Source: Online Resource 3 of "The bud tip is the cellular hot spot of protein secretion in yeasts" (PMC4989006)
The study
The authors follow recombinant and native secreted proteins in the budding yeast Pichia pastoris, a host used for protein production, using several microscopy methods to study their passage through the cell and their release.

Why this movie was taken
It is a long-term live recording meant to cover a complete cell cycle. Living P. pastoris (strain CBS7435) constitutively express human serum albumin, a secreted model protein, fused to oxGFP, a GFP variant suited to the secretory pathway. Green shows where the fusion protein is; there is no separate marker for any organelle or for the cell outline. Cells lie on a 4% agarose pad in minimal medium and were filmed by confocal microscope for 3 h, with a z-stack (22 steps of 0.3 µm) every 5 min. The movie is one fluorescence panel of 37 frames. It is probably a single layer of the stack, but which one is not stated. No clock or scale bar is visible in the frames supplied.

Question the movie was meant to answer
Where in the cells is the tagged protein, and does its distribution change as cells grow and divide?

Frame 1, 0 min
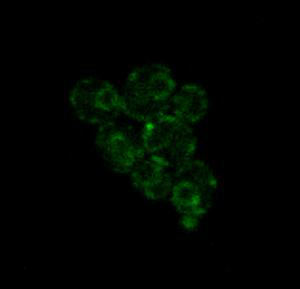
These budding yeast cells make human albumin fused to oxGFP continuously and export it through the secretory pathway. In yeasts generally, such a protein enters the endoplasmic reticulum (ER) as it is made, folds there, passes through the Golgi, and leaves in vesicles that are delivered mainly to the growing bud. Yeast ER has two main domains, the nuclear envelope and a cortical network beneath the plasma membrane, and a bud inherits cortical ER from its mother well before the nucleus divides. The recording asks where the fusion protein resides along this route, and whether that changes as cells grow and divide.

At the start, the cluster holds most of its visible albumin-oxGFP in an ER-like pattern: several cells show a closed inner ring, probably the nuclear envelope around an unlabelled nucleus, and a patchy line along the cell edge, as expected of cortical ER. The lowermost cell appears to be budding, with its ring lying toward a small bud that already contains abundant fusion protein; that could be inherited ER, arriving secretory cargo, or both. A few brighter spots, including one where cells meet near the cluster's centre, could be dense ER, Golgi or protein held at a division site; without organelle markers these cannot be separated.

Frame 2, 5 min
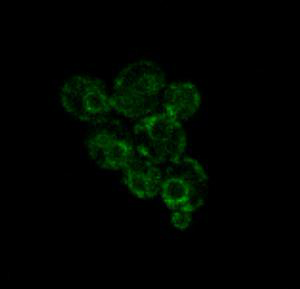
The budding cell at the bottom of the cluster now looks as though it has already supplied its bud with ER while keeping the nucleus. Albumin-oxGFP, which filled the bud diffusely at 0 min, now outlines its edge around a darker centre, as expected of cortical ER. A closed nuclear-envelope ring remains in the mother, so the bud's ring is unlikely to be a second nucleus. This favours inherited ER as the main source of the bud's signal, although secretory cargo at the bud surface would look similar.

The mother's fusion protein is densest between the nucleus and the bud, in the nuclear envelope's bud-facing side and a patch near the neck. That is probably ER linking the two regions, but Golgi near the neck is possible. The whole cluster has shifted and many outlines are sharper, so a changed focal plane could explain much of this difference, including loss of the bright central spot; I would not infer transport or bud growth yet.

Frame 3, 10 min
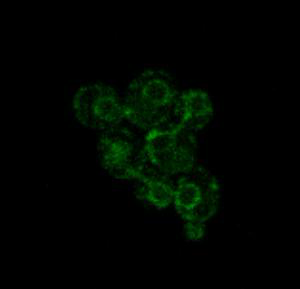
Albumin-oxGFP still sits in an ER-like pattern. The main new feature is a continuous strand running from a dense patch at the far edge of the central cell, across its contact with the upper-right cell, where only separate patches showed at 5 min; it ends in a bright point on a ring-like outline in that neighbour. If these two are mother and daughter, this is the layout expected of a late-mitotic nuclear envelope stretched through their neck, with one end in each cell. Cortical ER lining two touching cells could look similar, so one frame does not establish nuclear division.

The top cell now shows a closed nuclear-envelope ring where signal was diffuse, while the middle-left cell's ring has become a filled patch. Such opposite changes suggest that the optical plane now cuts these nuclei at different levels, rather than that the ER has reorganised.

The lowermost mother keeps its nucleus, and its bud has not clearly grown. The bud's signal again looks patchy and filled, so its edge pattern at 5 min is weaker evidence for inherited cortical ER than I suggested.

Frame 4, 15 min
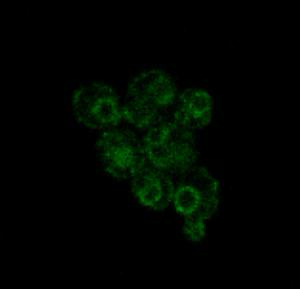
The central and upper-right cells may have just finished dividing a nucleus between them. The albumin-oxGFP strand that joined them at 10 min is gone, along with the dense patch at its end. The upper-right cell now holds a compact closed ring, and the central cell has a weaker, incomplete one near where the patch lay. In budding yeasts, late mitosis stretches the nuclear envelope through the neck until the bridge breaks and two round nuclei remain, a sequence that fits a 5-min interval. This makes nuclear division more plausible than I allowed at 10 min, but not certain: the top cell's ring has become a filled patch over the same interval, so the optical plane has probably shifted too and could have lost a persisting strand.

The lowermost mother keeps a complete nuclear-envelope ring, now slightly nearer the neck. That could be early positioning for division, but the shift is small. Its bud still contains patchy fusion protein, with no clear growth or second nucleus.

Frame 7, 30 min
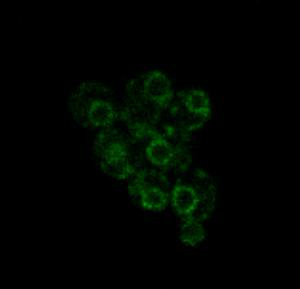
The budding cell at the bottom of the cluster is growing its bud while its nucleus stays behind. The bud enlarged gradually, by roughly a tenth in width and about a quarter in length, its tip advancing while the neck stayed in place. Albumin-oxGFP now lines its edge, most clearly at the tip, around dimmer but still labelled contents. This again fits cortical ER spreading as the bud surface expands, though cargo arriving for export could contribute. The mother's nuclear-envelope ring has not moved closer to the neck, so the slight shift at 15 min gives little support for early positioning. The bud shows no second nucleus.

The central cell now has a complete nuclear-envelope ring, seen only as fragments in between, while the upper-right cell kept its own ring. The strand between them has not returned. Both cells therefore probably hold a nucleus, as expected after division, but an earlier shared nucleus remains unproven: the top cell's patch has also become a ring, so changing focus could account for the central ring's appearance.

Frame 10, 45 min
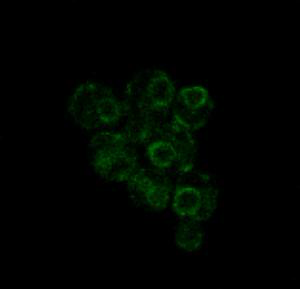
The lowermost cell is still enlarging its bud without having moved its nucleus into it. The bud lengthened by about a sixth and widened only slightly, and albumin-oxGFP still marks its edge, mostly on the side away from the mother, over weaker internal signal. The continued rim fits cortical ER covering a growing surface, though cargo near the plasma membrane remains possible. The mother's nuclear-envelope ring stayed closed and did not stretch toward the neck, so mitosis has not visibly begun.

The top cell is probably starting a bud of its own. Fusion protein appeared in the small space between the top, middle-left and central cells at 35–40 min, at first as two spots, and the paired transmitted-light recording of the same cells shows a faint small body there at 40–45 min, against the top cell's lower edge. Its first signal is probably inherited ER or arriving cargo.

The central and upper-right cells kept separate nuclear-envelope rings throughout, with no strand reappearing between them. This makes one nucleus per cell more secure, but still does not prove that they shared one at 10 min. Rings fading in the upper-left and lower-middle cells probably reflect changing focus, since neighbouring nuclei stay sharp.

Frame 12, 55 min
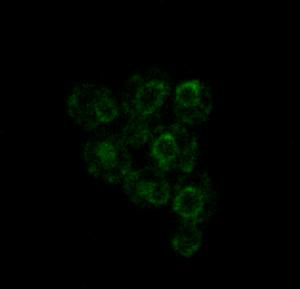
The lowermost cell keeps growing its bud and may now be connecting it to the mother's nuclear region. The bud's far edge moved outward and its width rose by about a tenth, while albumin-oxGFP stayed densest along the side away from the mother, consistent with cortical ER or cargo beneath an expanding surface. At 55 min a faint strand reaches from the mother's nuclear envelope toward the neck, where there was little signal at 50 min. It could be an ER tubule, or the envelope starting to extend for mitosis; the ring itself remains nearly round, so I would not call division yet.

The top cell has begun moving its nucleus toward its new bud. Its nuclear-envelope ring stretched to about one and a half times as long as wide and shifted by nearly half its diameter toward the side where the bud has grown into the space below. Microtubules pulling the nucleus toward the neck are a likely cause, though nothing here reports them.

The central cell's nuclear envelope looks mildly oval, with dense fusion protein at both ends; that cell shows no bud, so I would not read this as mitosis. The lower-middle cell's ring has returned, supporting focus as the reason it faded.

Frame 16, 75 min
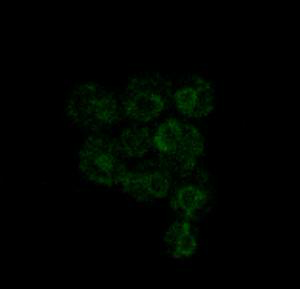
The lowermost cell is now probably dividing its nucleus between mother and bud. A compact albumin-oxGFP ring lies inside the bud, and a strand runs from it back to the neck, in line with a second strand from the mother's ring; a faint gap separates them. This fits late mitosis, when the spindle elongates inside an intact nuclear envelope and draws it through the neck into a thin bridge. The mother's ring first moved about a fifth of its diameter closer to the neck, by 65 min. At 70 min a dense band lay just inside the bud with a loop-like outline beyond it, so the envelope probably entered between 65 and 75 min. The mother's ring narrowed by about a fifth from 60 to 75 min, which fits envelope passing to the daughter, though focus could contribute. The gap may be a thin or out-of-plane stretch, so I would not call the bridge broken.

The top cell is approaching the same step. Its nucleus, still elongated, moved a further third of its length toward the neck, and the bud beneath it now shows its own faint rim of fusion protein.

The central cell's nucleus was round again by 60 min, so its oval shape at 55 min was probably not early division.

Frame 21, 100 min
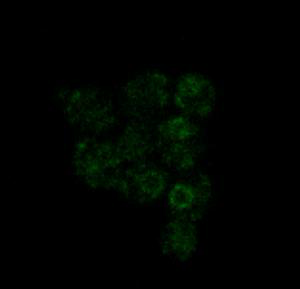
The lowermost cell has probably finished nuclear division. The albumin-oxGFP strand through the neck was gone by 80 min, leaving a short tail in the mother, while mother and bud each held a closed nuclear-envelope ring until 85 min, so the bridge likely broke within about 5 min of the 75-min view. Loss of the strand alone could be focus, but the rings also moved apart: by 80 min the mother's sat far from the neck and the bud's near its tip, as expected when an elongated spindle pushes the two nuclei to opposite ends. The mother's nucleus then drifted partway back by 90–100 min, probably relaxing after spindle disassembly. The bud's ring blurred from 90 min, most likely because its nucleus left the optical plane.

The top cell may be dividing its nucleus too. Its ring lay close to the neck at 75–80 min and then dissolved into weak signal, while its bud showed a small, faint ring at 90 min; this is tentative, since focus also changed.

In the upper-left cell, fusion protein gathered along the outer edge from 90 min, and a faint patch lies just beyond it at 100 min. This is a new bud receiving ER or cargo: the paired transmitted-light recording shows it emerging there by 85–90 min.

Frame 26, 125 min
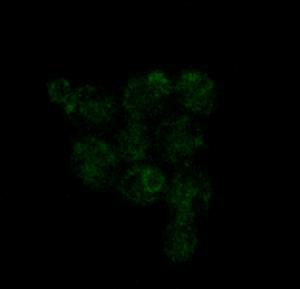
The upper-left cell is enlarging its new bud and supplying it with albumin-oxGFP. The faint patch beyond its edge became a distinct small body by 105 min and a rounded bud by 115 min, then widened by about another fifth by 125 min. Fusion protein filled the bud diffusely at first, then lay mainly along its edge around a darker centre at 120–125 min. That fits early inheritance of cortical ER, which in Saccharomyces enters as the bud emerges (PMC8627559), with secretory cargo possibly contributing. A nucleus this soon is unlikely, since the lowermost cell's bud grew for over an hour before receiving one. The dense spot near the neck could be ER or Golgi.

The top cell's nucleus reappeared at the pole opposite its bud, as a patch at 105 min and a closed ring at 115 min, smaller than before it reached the neck. That fits a mother nucleus sent to the far end after division, as in the lowermost cell, although no bridge was seen.

The lowermost mother's nuclear-envelope ring became patchy, a ring reappeared nearer the neck at 120 min, and by 125 min only diffuse signal remained, now reaching the daughter. Focus probably explains much of this; I would not infer renewed mitosis.

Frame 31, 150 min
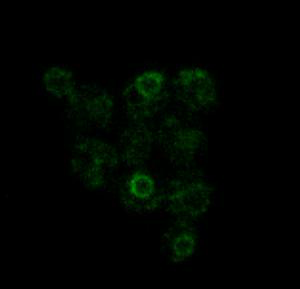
The upper-left cell is still enlarging its bud, which widened by roughly a quarter. Albumin-oxGFP again lines the bud edge around a darker centre at 150 min, as expected of cortical ER under a growing surface. The rim is as wide as the bud, so it is unlikely to be a nucleus. A faint link now runs through the neck, probably ER, but nuclear division has not visibly begun.

The middle-left cell is probably budding as well, outside this optical plane: the paired transmitted-light recording shows a small out-of-focus body growing at its outer shoulder from about 130 min, where the fusion protein shows nothing yet.

The lowermost daughter's nuclear envelope returned gradually, from a diffuse patch at 135 min to a closed ring by 145 min. This supports my reading that its earlier blurring was focus, and that it kept its own nucleus. The mother's ring stays unresolved, and the dense spot near the neck at 130 min lasted one frame, too brief to interpret.

The lower-middle cell's nucleus drifted about half its diameter toward the cell centre while staying round, so this is repositioning rather than mitosis. Its brighter envelope probably reflects better focus, not protein accumulation.

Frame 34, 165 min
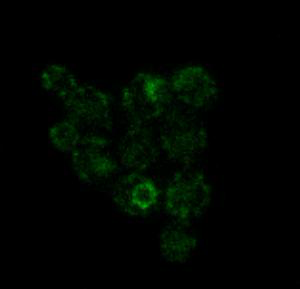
The middle-left cell's bud has entered the optical plane. A rounded body with a faint albumin-oxGFP rim appeared beside its outer edge at 155 min, already about four-fifths as wide as the upper-left cell's bud, which needed some half an hour from emergence to become a rounded bud. It therefore grew out of view; the paired transmitted-light recording shows the same body enlarging since about 130 min and coming into focus at 155 min. Its rim could be cortical ER. It touches the shoulder of the middle-left cell, but parentage is not certain.

The upper-left bud keeps its cortical pattern, clearest at 160 min, with no nucleus resolved inside.

The top cell's nuclear-envelope ring became a dense bar by 155 min and a compact patch by 165 min. Early nuclear elongation is possible, but the lowermost daughter's ring also dissolved into diffuse signal by 155 min, so a different optical level is likelier. The lower-middle nucleus lay about half its diameter farther toward the cell edge at 155 min, then stayed there as a closed ring. The step exceeds the cell's own small drift, so its earlier inward move was not steady positioning, but it coincides with the change of optical level and its speed is uncertain.

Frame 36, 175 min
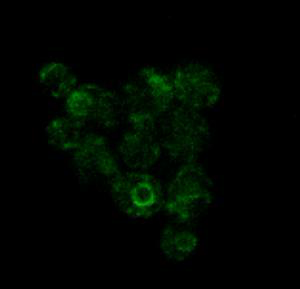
The upper-left cell may be bringing its nucleus to the bud neck ahead of division. A diffuse albumin-oxGFP patch on the neck side at 170 min became a compact, rounded body of nuclear size by 175 min, in a cell that showed only scattered signal at 165 min. Its bud is now about 90 min old, counted from its emergence in the paired transmitted-light recording, and the lowermost cell's bud also grew for over an hour before receiving a nucleus, so the timing fits. A nucleus entering the optical plane near its upper or lower surface would look similar, and no envelope extends into the bud, which keeps its cortical pattern.

The lowermost daughter's nuclear-envelope ring returned by 175 min, confirming that focus caused its earlier loss. Its mother's transverse strand appears in one frame only and could be ER or nuclear envelope.

The top cell's dense patch tilted and lengthened without splitting, so division remains unsupported there. The lower-middle nucleus stayed in place as a closed ring, showing that the fusion protein still occupies the nuclear envelope late in the recording.

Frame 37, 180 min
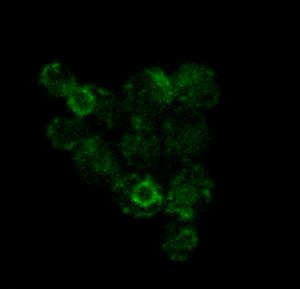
The upper-left cell has most likely placed its nucleus at the bud neck. The compact albumin-oxGFP body seen there at 175 min is now a nearly closed ring around a dark centre, as expected of a nuclear envelope cut through its middle. This strengthens the nuclear reading, although a focus shift could explain why the ring resolved only now. The bud holds signal reaching to the neck but no second ring, so the recording ends before any visible nuclear division in this cell.

The lower-middle nuclear envelope has become angular, with dense points toward the cell edge. These may be junctions with ER tubules running to the cortex, but one frame cannot show remodelling. The lowermost mother's transverse strand is gone, so it gives no evidence of renewed mitosis.

Over the 3 h, the fusion protein kept an ER-like pattern, following the ER into buds and the envelope into the daughter. Leaving the ER is probably a slow step. For another secreted protein made in this yeast, an antibody fragment, secretion had a half-time of about 75 min and more was degraded inside the cells than exported (PMC3147017). Neither secretion nor degradation is visible here.

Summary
These yeast cells make albumin-oxGFP continuously, and most of the visible protein lies in an ER-like pattern: nuclear-envelope rings and patchy cortical lines, with dimmer signal between. In the lowermost cell, the small bud already held fusion protein at 0 min and grew for over an hour while the nucleus stayed in the mother. By 75 min, a ring in the bud and a strand through the neck indicated late nuclear division, with the envelope probably drawn across by the spindle. The strand was gone by 80 min and the two nuclei lay far apart; the mother's drifted partway back by 90–100 min. The top cell probably budded into the cluster's centre from about 40 min, moved its elongated nucleus to the neck at 50–80 min, and showed a smaller nucleus at the opposite pole from 105–115 min, which fits an unseen division. The upper-left cell's bud emerged by 85–90 min in the paired transmitted-light recording, held visible fusion protein by 100 min, and most likely had a nucleus at its neck by 175–180 min. The middle-left cell probably budded from about 130 min, entering this plane at 155 min. Rings in several other cells came and went, mostly because the focal plane shifted. Export and cytokinesis were not directly visible; in transmitted light the lowermost pair was still attached at 180 min.

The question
The movie answers this partly. The tagged protein is mainly in a nuclear-envelope and cortical ER-like pattern, seen at 15, 150 and 180 min. This kind of location persists through growth and division, but its layout follows the cell cycle: protein occupies buds before a nucleus arrives (0–60 min; 100–180 min), spans the neck during probable nuclear division (75 min, and perhaps between the central and upper-right cells at 10 min), then surrounds separate nuclei (80–85 min). Without organelle markers, ER identity is inferred, and Golgi or vesicles cannot be excluded. Total signal fell by about a quarter by 95 min and nearly doubled by 180 min, but focus shifts prevent reading this as a change in amount. The stages come from different cells; no single cell is followed clearly from one budding to the next.

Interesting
1. The lowermost cell's nuclei moved far apart by 80 min, then the mother's returned partway. Spindle elongation followed by relaxation is likely; the top cell's nucleus also ended opposite its bud, but stayed there. Confidence is moderate, since focus changed. Tubulin and nuclear-pore markers, imaged through full stacks, would test it, with brief microtubule depolymerisation after division.

2. The lower-middle nucleus moved inward by 150 min and lay nearer the edge again at 155 min, without dividing; its envelope became angular at 180 min. Microtubule or ER tethers could pull on it. The displacement exceeds the cell's drift, but its fastest step coincides with a focus shift, and its cause is speculative. Transmitted light also shows an out-of-focus body beside this cell from about 125–130 min, possibly a bud of uncertain parent. Faster three-dimensional imaging with microtubule or ER-tether disruption would help.

3. Dense fusion protein recurs near the lowermost mother's neck (5, 130 and 180 min). It could be ER, an ER exit site with nearby Golgi, or cargo directed to the division site. Confidence is low, because these may be unrelated structures. Co-imaging with Sec13, a Golgi marker and a septin would distinguish them.

